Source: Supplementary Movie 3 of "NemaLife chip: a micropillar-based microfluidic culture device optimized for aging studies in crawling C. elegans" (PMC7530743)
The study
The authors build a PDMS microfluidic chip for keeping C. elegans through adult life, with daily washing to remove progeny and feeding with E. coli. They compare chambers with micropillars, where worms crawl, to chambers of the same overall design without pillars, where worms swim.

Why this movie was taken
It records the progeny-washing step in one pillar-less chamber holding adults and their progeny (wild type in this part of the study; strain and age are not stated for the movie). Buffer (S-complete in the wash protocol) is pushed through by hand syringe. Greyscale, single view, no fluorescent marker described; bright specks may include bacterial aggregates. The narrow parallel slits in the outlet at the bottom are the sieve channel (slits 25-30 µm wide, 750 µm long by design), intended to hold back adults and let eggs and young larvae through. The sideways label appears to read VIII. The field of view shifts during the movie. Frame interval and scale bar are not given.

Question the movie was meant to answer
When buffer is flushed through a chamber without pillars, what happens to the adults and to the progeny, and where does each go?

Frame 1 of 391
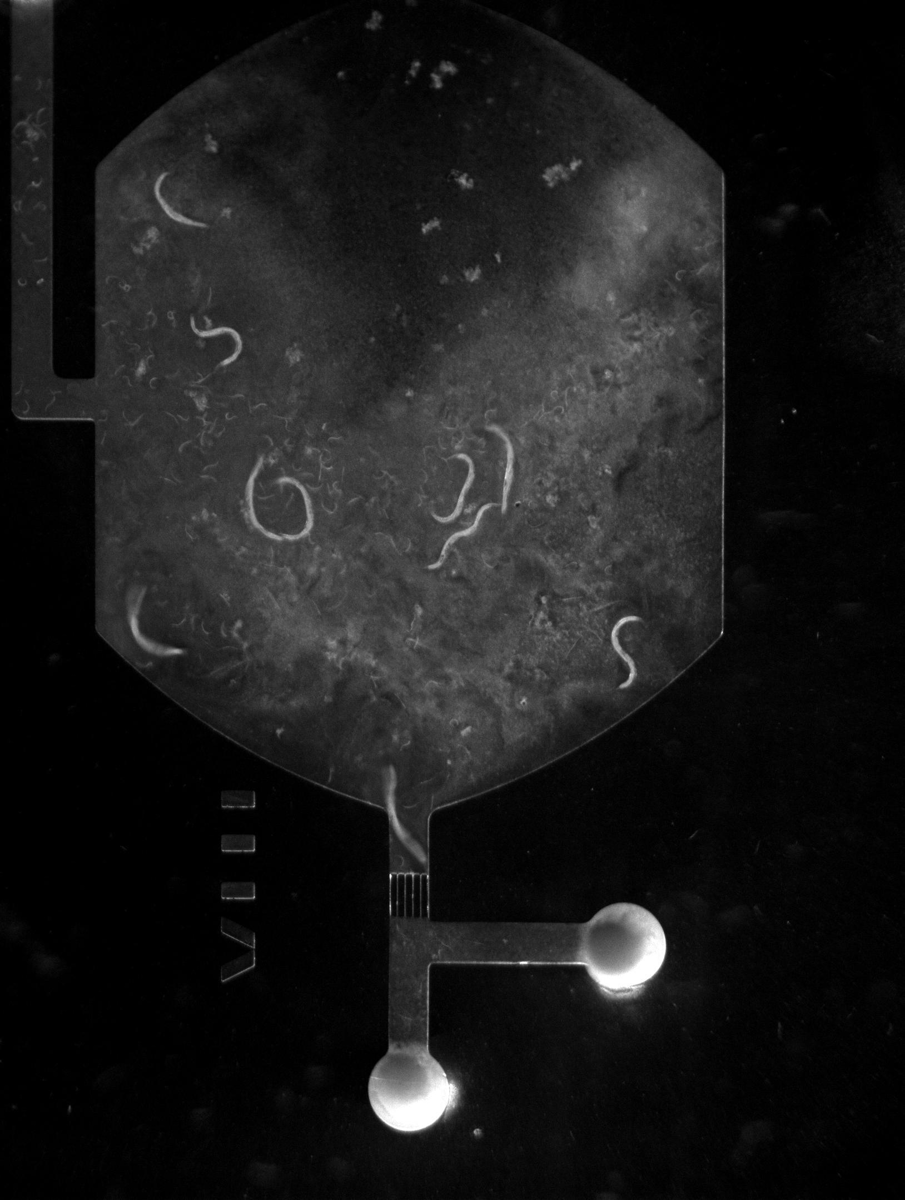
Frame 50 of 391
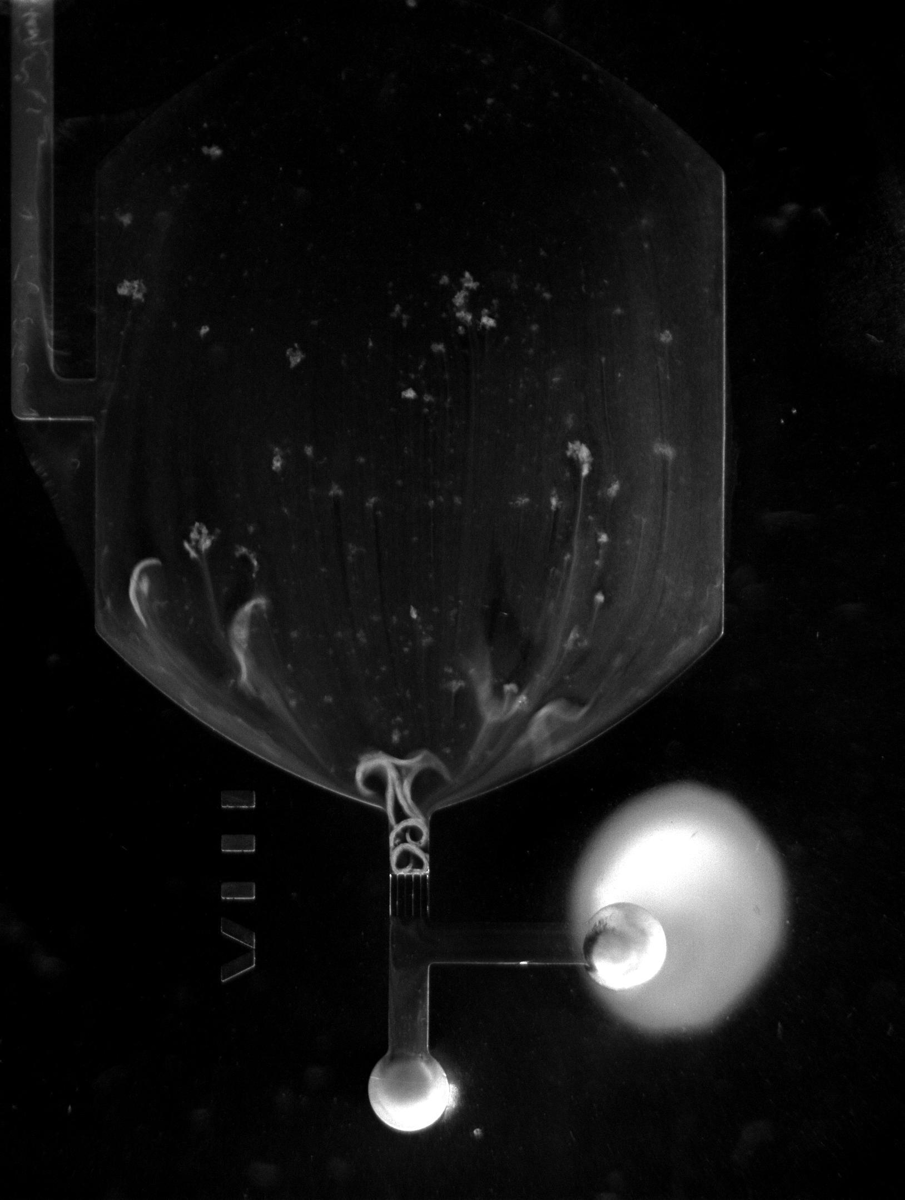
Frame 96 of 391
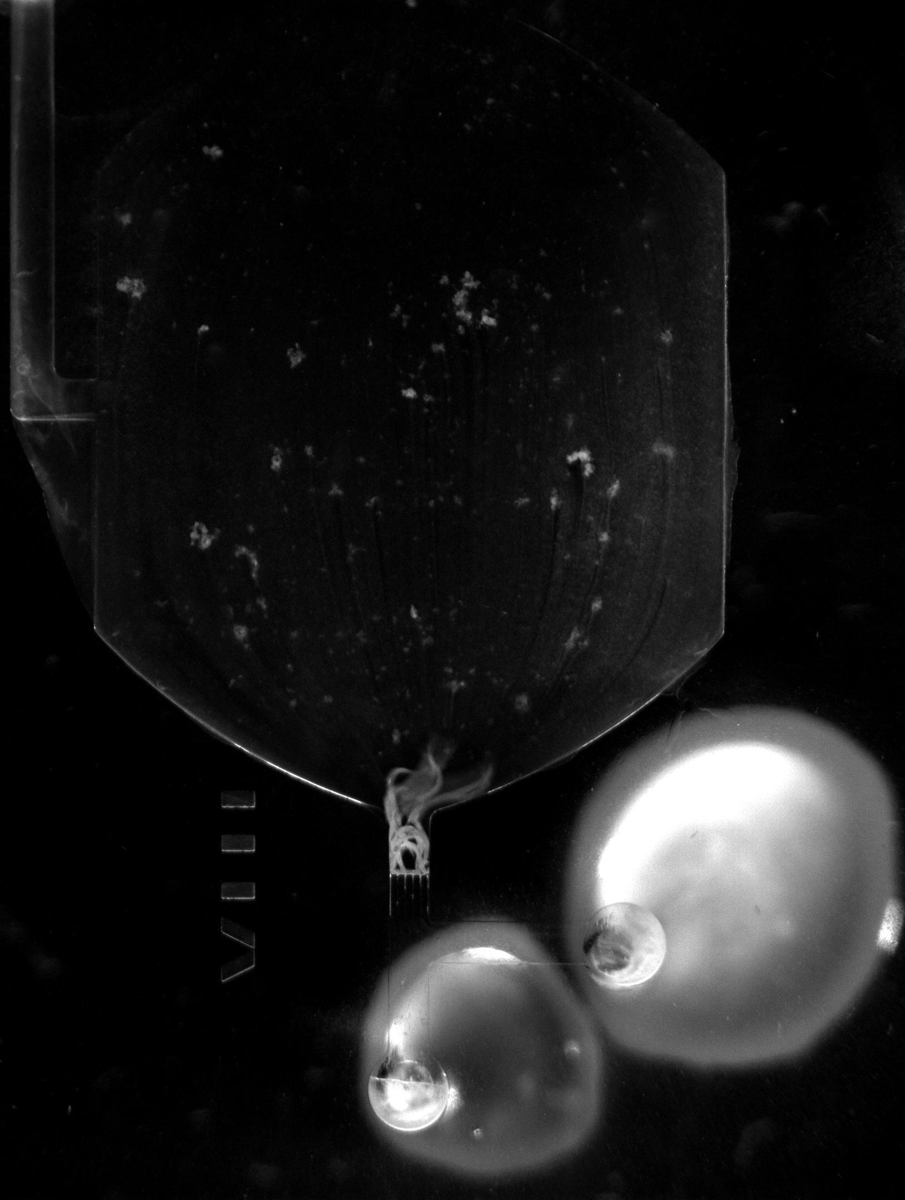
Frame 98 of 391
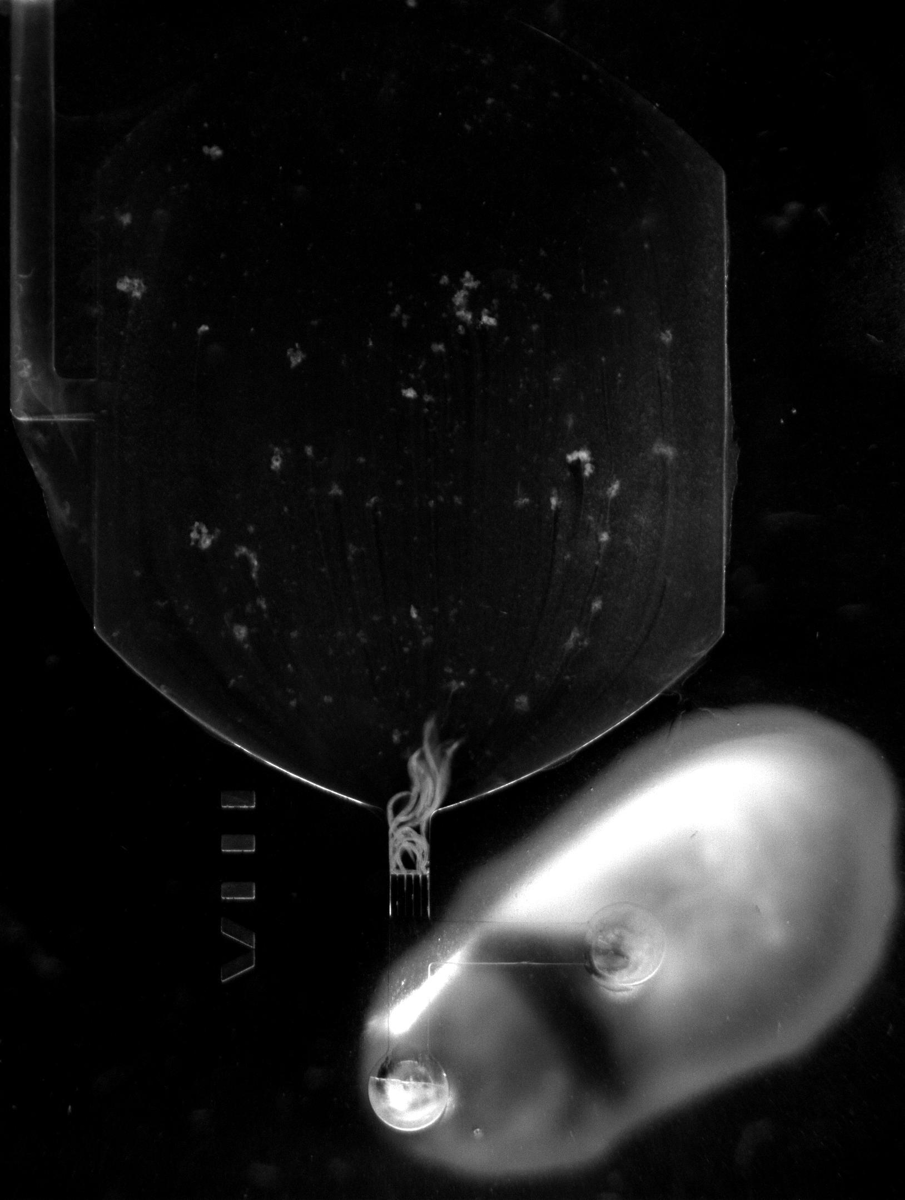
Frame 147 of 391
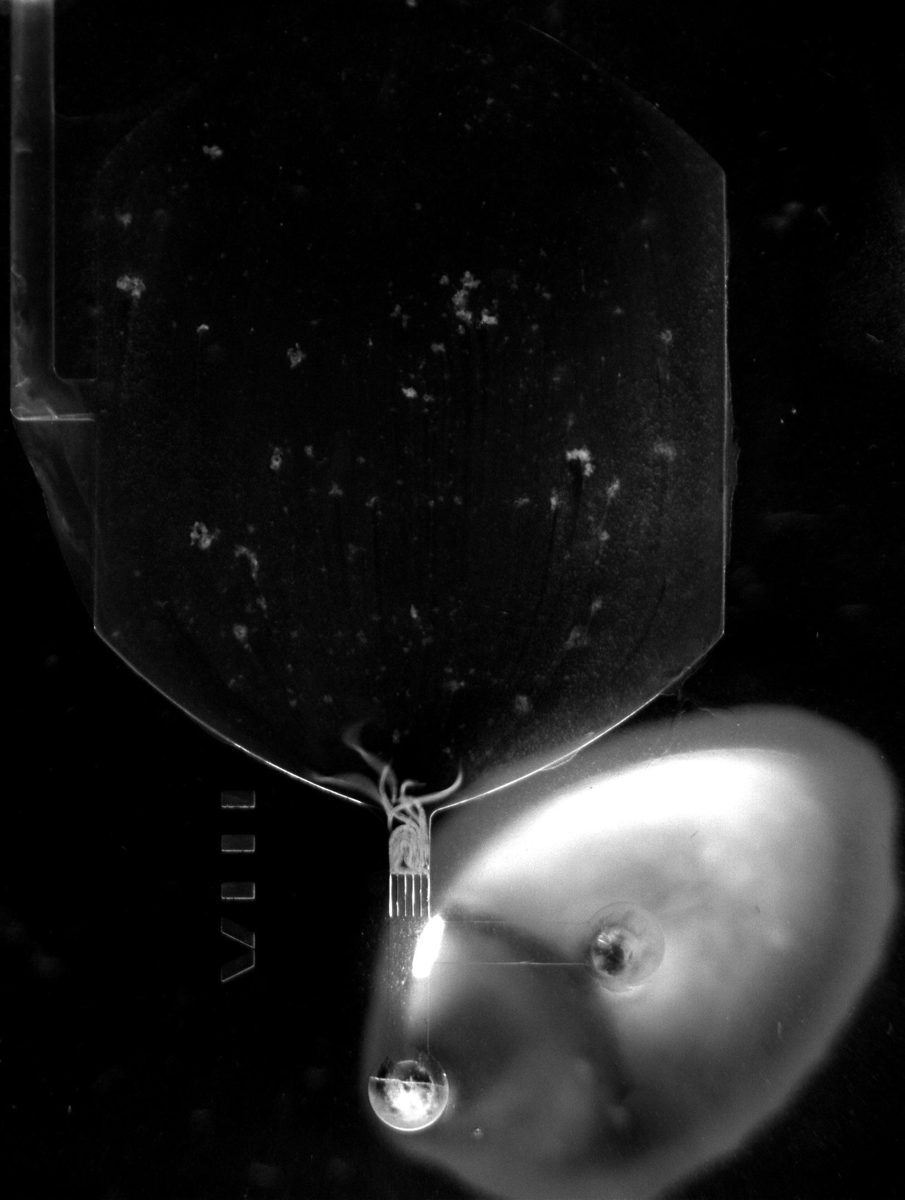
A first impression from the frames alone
Adults seem to bend much faster after the wash than before it. Seen: in frames 1-23 adult bodies are crisp and posture changes slowly; the C-shaped adult in the upper left keeps almost the same place and shape in frames 1, 12 and 23. In slack fluid after the first flush (frame 235) and second flush (frames 374-379), free ends are smeared into leaf-shaped envelopes within one exposure, while knot and food clumps stay sharp. Established: C. elegans slows on bacterial food, responds to mechanical stimulation, and bends faster in thinner fluid. Inference: the wash may switch the adults from slow behaviour in food to vigorous swimming, through arousal, food removal, thinner fluid or an escape response to confinement. Daily washing would then be a repeated behavioural stimulus in an ageing assay. Tethering at one end and a change in exposure are rival explanations.

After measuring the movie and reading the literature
Washing leaves more worms swimming, barely any faster
In one chamber, 3 of 10 adult worms were swimming before the wash and 6 of 6 adults outside the jam were swimming after the first wash, at only slightly faster beat rates at most.

What cannot be tested comes first. No adult can be followed through the knot, there is no flush with bacteria and no no-flow control, so the cause is open. The evidence is one chamber and one of its two flushes.

The first reader saw slow adults before the wash and fast, blurred ones after it. The contrast is real, but mostly in a different quantity. Before flow, I tracked ten adults over frames 2-19. Six are almost still, including the C-shaped one the reader relied on (0.001 body lengths per frame), and a seventh turns slowly. Three are swimming hard inside the food. Two of these smear within single frames as well, so leaf-shaped blur is not special to washed worms.

After the first flush, all six adults I can separate outside the knot are beating. That is 3/10 against 6/6 (p=0.011), but p=0.18 if three knotted animals count as inactive. The same unidentified animals are sampled twice, so these are descriptive figures.

Beat periods fitted from posture are 4.8 and 4.3 frames in two adults before, and 4.2 and 4.3 in two adults after. A speed-up of roughly 0-13% is possible. A cruder pixel method gives about 23%, which goes against me, but it misreads one adult whose midline is clear. One post-wash adult is free of the knot by frame 257 and keeps beating, so a held end is not required. After the second flush no reliable period was found; the best fits were slower, not faster.

Exposure is an unlikely cause in the compared windows, where the fixed label is similarly bright. Frames 213-230 and 367-376 are dark and should not be used. Frame rate is unverified.

The best reading is that more adults are in the swimming state after the wash. Flow, touch, food loss, crowding and chance bout switching remain candidates. One hook-shaped adult kept its pose until about frame 36, well into the flush, so arousal was not immediate for all. The pillared movies give no clean test.

The paper already reports momentary faster crawling during washing from fluid forces, in pillars, and describes stiff, stationary pillar-less adults (Figs 1, 3, 6, 10 viewed; supplement). The nearest other paper shows adult sleep falling when flow resumes; others show mechanical waking but also more sleep in gentle flow, and longer quiescence with bacteria. What is left as new is only the setting, so I score it as known behaviour.

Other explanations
1) Large speed-up of bending in all adults: 3/10 already swam, and posture-fit periods overlap nearly; <10%. A modest speed-up of about 0-13% (thinner fluid) is possible, 45%; crude pixel fits would allow about 23%.
2) Food loss or thinner fluid rouses them: food lengthens quiescent bouts in liquid, and bacteria wash out here; but three adults swam hard in food, and another study found less sleep with food. Main trigger 25%.
3) Escape from crowding at the neck: all post-wash adults are there. One adult is clear of the knot by frame 257 and keeps beating, so ongoing tethering is not required. Main trigger 15%.
4) Exposure or frame-rate change: label brightness similar in the compared windows, smear present before washing too; frame rate unverified. <5%.
5) Selection: inactive adults hidden in the knot; p rises to 0.18, yet six active adults exceed three. Inflates the effect; 25% that it explains much.
6) Spontaneous bout switching over ~200 frames: no time control; 15%.

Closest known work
Nearest: PMC7939084 (opened, passages): adult sleep falls sharply when flow resumes. Same: flow onset, immobile to active, adults in microfluidics. Differs: posts, 0.5 mm/s, hours, quantified. 
PMC7530743 (opened): momentary faster crawling in washing, attributed to fluid forces; tap response plotted; pillars only. 
PMC6834590 (opened, passages): quiescent bouts in chambers, strong mechanical stimulus reverses them; gentle flow gave more sleep and food less. 
PMC2834598 (opened, passages): swimming/quiescence alternation in liquid; E. coli lengthens quiescent bouts. 
PMC7478975 (search opening only): episodic swimming. 
Left as new: only the setting, a hand-syringe wash of a pillar-less chamber in one movie.

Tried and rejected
Whole-frame difference: dominated by droplets and lighting. Pixel Fourier fits: misread moving worms; kept as the adverse cross-check; still adults gave no in-range period, a negative control. First sag fit of left adult failed (R2 0.12) from one outlier at frame 258; dropping it gave 4.24, R2 0.92, and the same method recovered H at 4.80 v 4.82 by midline, a positive control. Smear width: thresholds and backgrounds differ. Period after second flush: field shifts, too short. Bulk activity in movies 1-2: camera motion, flow.

